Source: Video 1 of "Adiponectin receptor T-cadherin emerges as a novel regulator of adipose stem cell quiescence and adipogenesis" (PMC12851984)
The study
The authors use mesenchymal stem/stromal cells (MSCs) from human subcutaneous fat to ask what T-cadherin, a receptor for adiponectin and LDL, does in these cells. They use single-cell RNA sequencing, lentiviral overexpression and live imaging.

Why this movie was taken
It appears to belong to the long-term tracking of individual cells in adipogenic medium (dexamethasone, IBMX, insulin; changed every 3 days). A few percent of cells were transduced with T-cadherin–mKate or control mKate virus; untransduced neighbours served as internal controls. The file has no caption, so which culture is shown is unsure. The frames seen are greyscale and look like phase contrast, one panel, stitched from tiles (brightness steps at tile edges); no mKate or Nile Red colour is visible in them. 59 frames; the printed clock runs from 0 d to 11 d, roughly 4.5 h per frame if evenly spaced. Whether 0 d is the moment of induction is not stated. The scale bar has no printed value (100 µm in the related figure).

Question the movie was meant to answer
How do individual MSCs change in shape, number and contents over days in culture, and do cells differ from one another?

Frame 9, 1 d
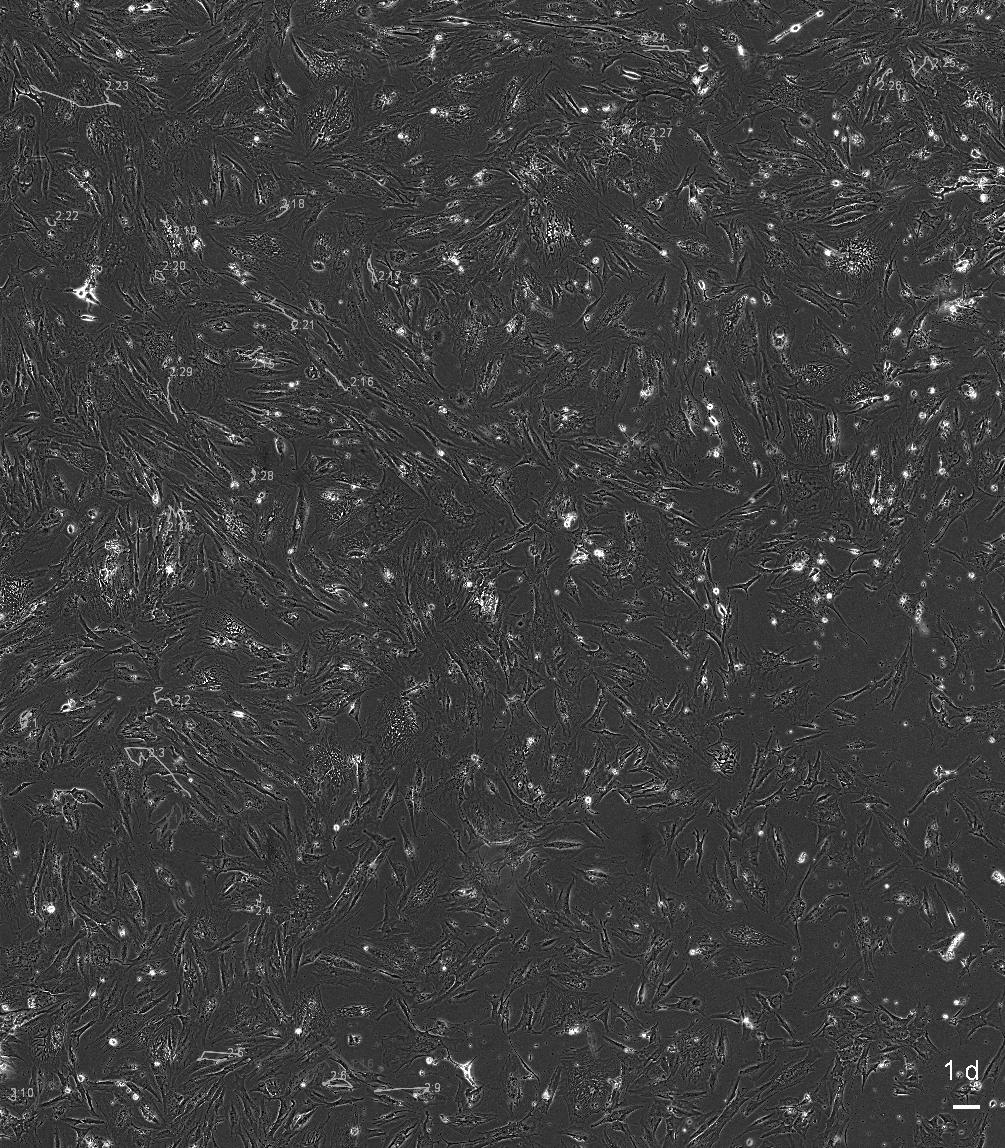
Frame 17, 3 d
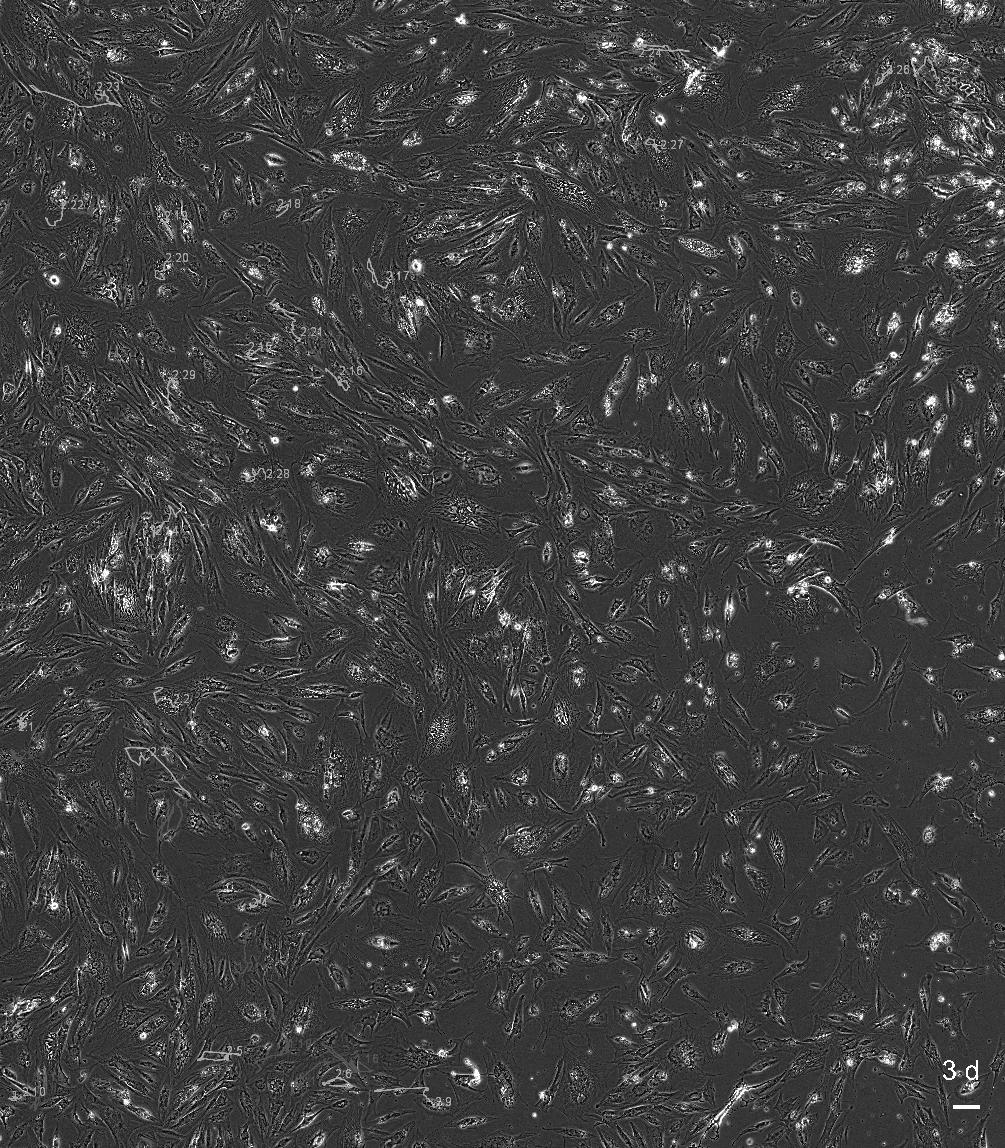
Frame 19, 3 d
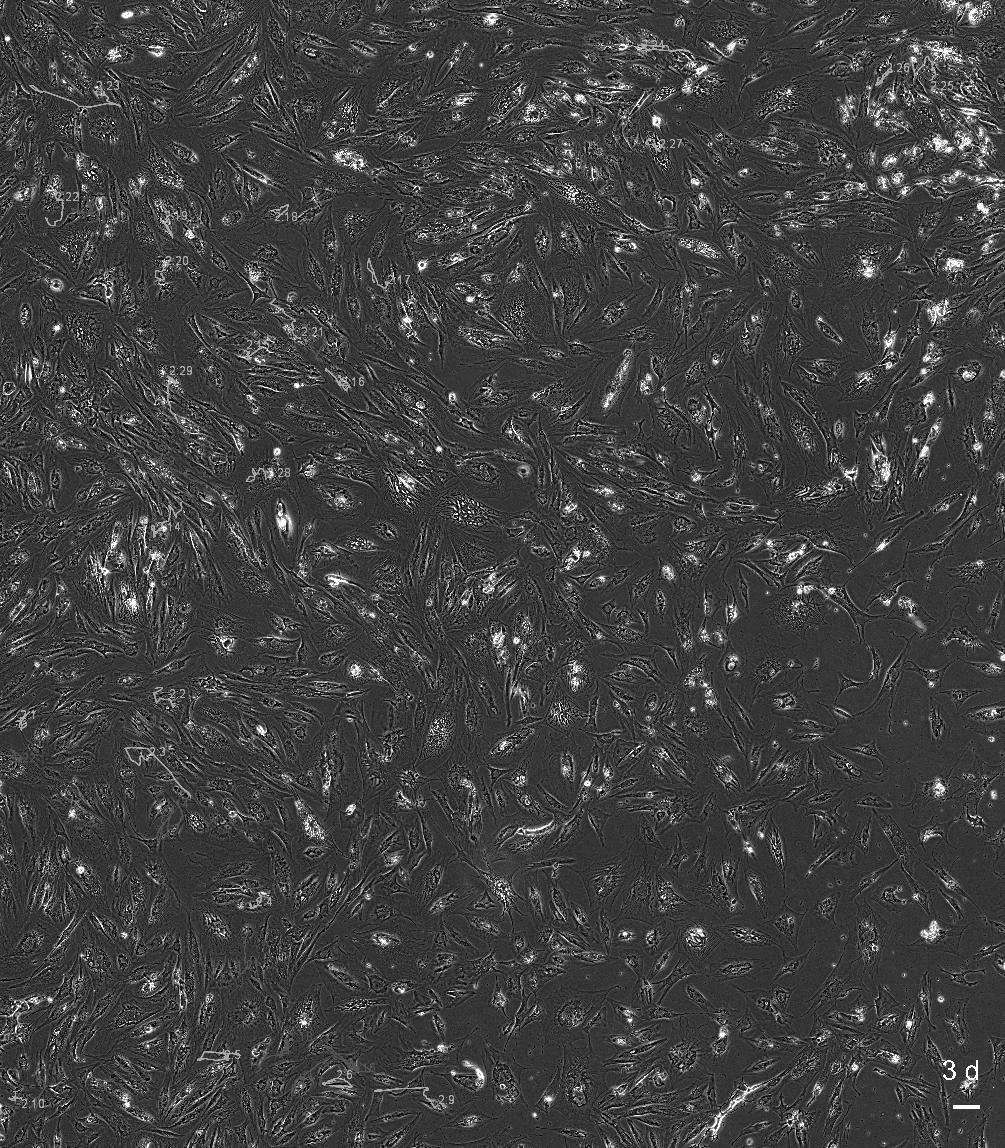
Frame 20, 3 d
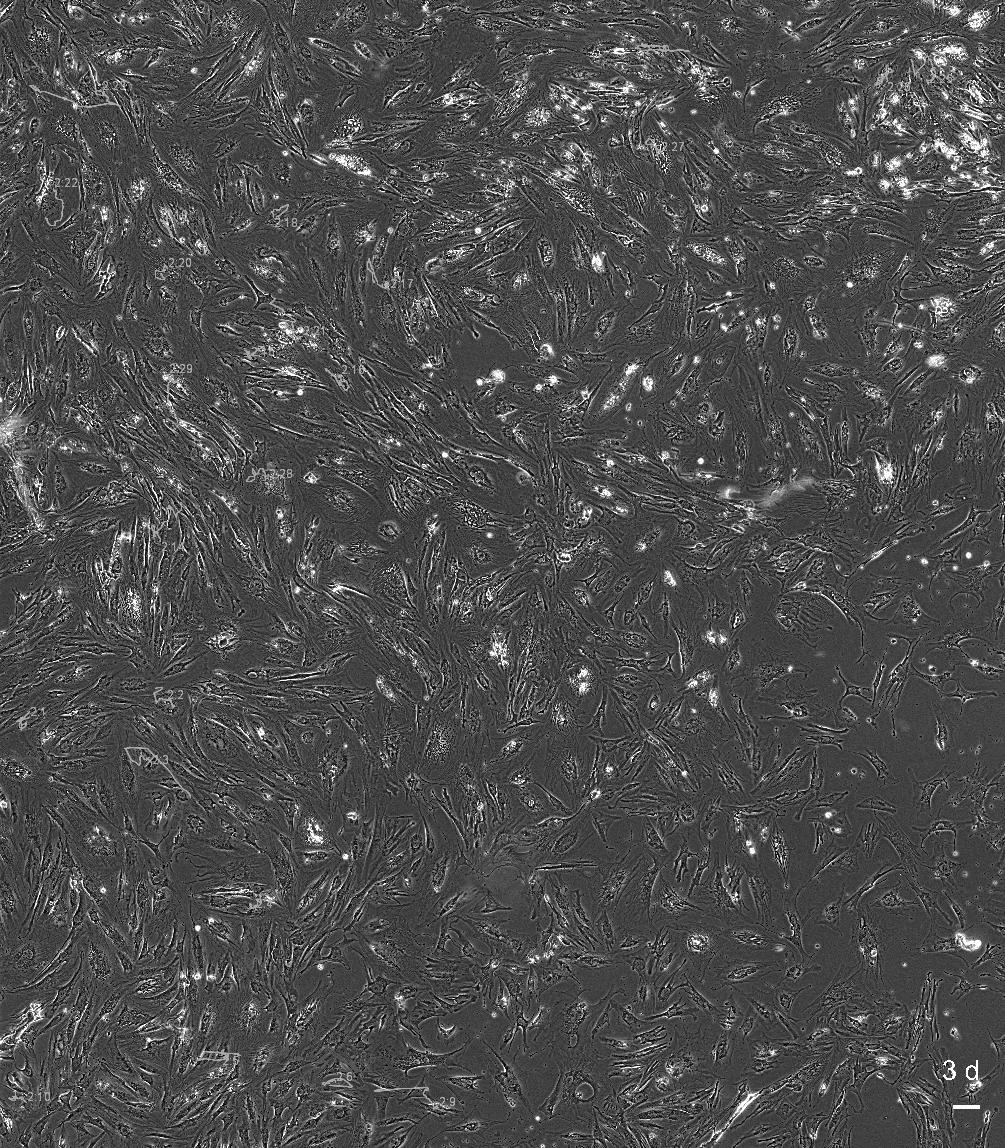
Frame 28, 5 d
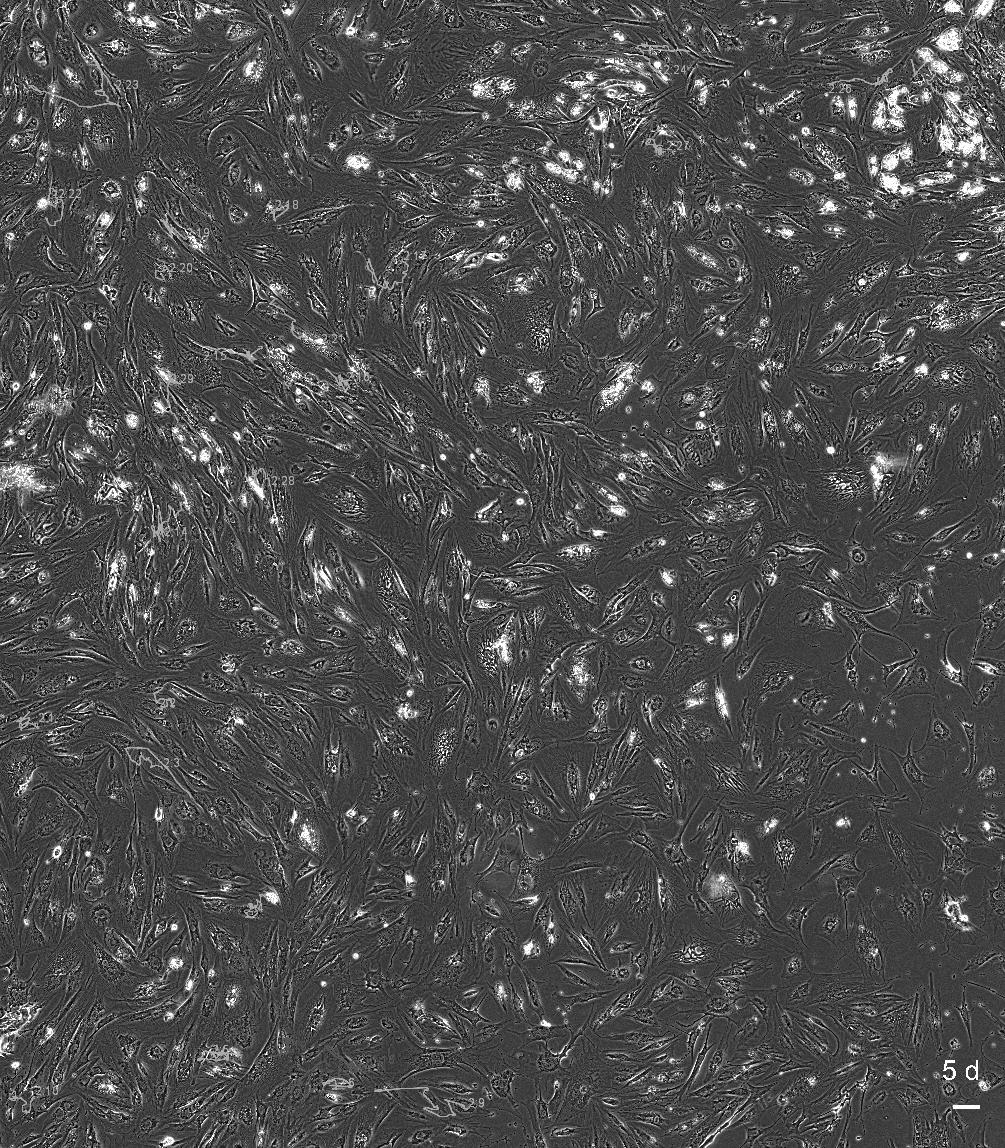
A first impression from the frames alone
The same handling event is followed by opposite responses: most cells stretch, while the upper-right patch brightens and condenses. Seen: between frames 19 and 20 the field steps and most of the layer becomes longer, better aligned spindles. Over the next five frames (about a day) the upper-right patch goes from a loose group of granular cells to the brightest, densest part of the field. The general contrast step cannot fully explain this, because most of the layer gains no comparable bright bodies. Inference: the patch may already have been primed, so that fresh medium (insulin, serum lipid) fed storage there and restored adhesion and tension elsewhere. That would make the first feed a branch point rather than a neutral event. Alternatives are weaker adhesion in a crowded corner, or a focus tilt that exaggerates thick cells.

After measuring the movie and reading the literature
Feeding not shown to split cell fates
In this one movie a corner group of fat-forming cells was already brightening before the day-3 disturbance, with no consistent change of pace after it, while outlines elsewhere looked longer for about a day, so the event is not shown to send cells down opposite paths.

First, what could not be tested: there is no second movie, sham exchange or lipid dye, and too few outlines inside the patch to measure stretch there. Everything below is one movie and one patch.

The reader saw two cell behaviours split at a handling event on clock day 3. The event is real: between frames 19 and 20 the grey level jumps, the image shifts by nearly 4 pixels and debris moves. It fits the paper's 3-day medium changes, but no frame is marked as a feed.

The patch had already started. Granular bright bodies are visible by frame 14 and clear by 16-19, and bright area rises from 1.5% to 6.9% before the event. After correction for the contrast step, its slope does not change beyond error in mean signal (-0.0035 +/- 0.0069) or log area (+0.039 +/- 0.054), and its lead over the rest grows no faster (-0.017 +/- 0.014). Evidence on the other side: linear area growth steepens, and 7 of 12 bodies chosen before the event steepen with one gain correction, against 3-4 of 12 with another. A modest acceleration is therefore not excluded; a trigger is not shown.

The rest of the field is not shown to do the opposite. It too gains bright bodies, 0.37% to 2.06% of the whole field from frame 13 to 26. Whether it speeds up depends on the threshold, and my first tracing result (21 of 24) was selection bias: with pre-event picks it is 27 of 48 or 22 of 48. The patch stays far ahead.

The stretch is partly confirmed. Elongated outlines rise from 40 of 316 to 83 of 319 in one frame, in 14 of 16 tiles, and mostly relax within about a day. A weaker rise follows the second event (13 of 16 tiles) and none the third. Sharpening earlier frames does not create it, but slight blur of frame 20 removes much of it, so part is optical. Alignment hardly changes. Cells outside the patch resettle more slowly, though the patch is disturbed as well.

The best reading, about 70%, is ordinary asynchronous fat formation with an early cluster, plus a brief handling response. That the bodies are lipid is inference. The paper reports partial, clustered differentiation, and human fat stem cells are known to gain droplets at about day 3-5, with early density and secreted-factor effects. What remains as new is small: a brief, partly optical elongation after 2 of 3 events.

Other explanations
1. Feeding is a branch point. For: timing by eye; linear patch area and 7/12 pre-picked bodies steepen. Against: brightening began before; three regression slopes unchanged within about 1 SE; the rest brightens too. About 8%; needs sham exchange and dye, neither possible here.
2. The contrast step creates the impression of a triggered patch. For: gain proxy 37 to 47, patch mean 82.6 to 101 in one frame. Against: real growth before and after. About 80% as a contributor, not the whole.
3. Rounding by weak adhesion in a crowded corner. Granular, long-lived bodies argue for stored material, but without dye it is not excluded. About 10%.
4. Focus tilt makes the patch. Against: lead builds over frames 13-19 without a handling step. About 5%.
5. The stretch is optical. For: blurring frame 20 by 1 px nearly removes it; none at event three. Against: sharpening does not create it; at equal blur frame 20 is still about 1.5 times frame 19; 14/16 tiles. About 35%.
6. The layer stays unsettled longer than the patch. Masked lag-3 correlation for 19-22: patch 0.45, five other regions 0.23-0.32; for 16-19: patch 0.46, others 0.43-0.52. Against: pairs spanning the event (17-20, 18-21) also fall to 0.31 in the patch. One patch only.

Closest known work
Nearest: PMC8632106 (opened, passages): phase-contrast live imaging of human fat stem cells; lipid droplets rise at about day 3-5 after a lag, and cell cover correlates with later adipose area. Same: onset timing and label-free view. Differs: no test of medium change or single patch.
PMC3665830 (opened, passages): human fat stem cells; auto/paracrine factors act early and density helps, and it cites work on cell clusters and shape. Offers a reason for an early local group. Differs: perfusion, no day-3 feed split.
PMC4959269 (opened, passages): all-or-none commitment precedes lipid, insulin then grades fat content. Differs: OP9 cells, no feed response.
PMC6027917 (opened, passages): differentiating adipocytes are sensitive to liquid handling. Differs: not a stretch.
PMC6447157 (abstract opening only): heterogeneity within bone-marrow MSC colonies.
Left as new: at most a brief elongation after 2 of 3 handling events in one movie, partly optical.

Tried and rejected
Raw brightness (gain step). Tracing bodies picked at frame 26 (selection bias; repeated with picks at 17, 19 and 22 and four gain settings, a check: outside-patch acceleration disappears with pre-event picks). Equal exponential growth in patch and rest (dropped: depends on the threshold). Coherency (no event-specific change; gain-insensitive, lowered by blur). Unmasked lag-3 correlation (static bright bodies; masked repeat). Stretch inside the patch (0-5 outlines per frame, too few).

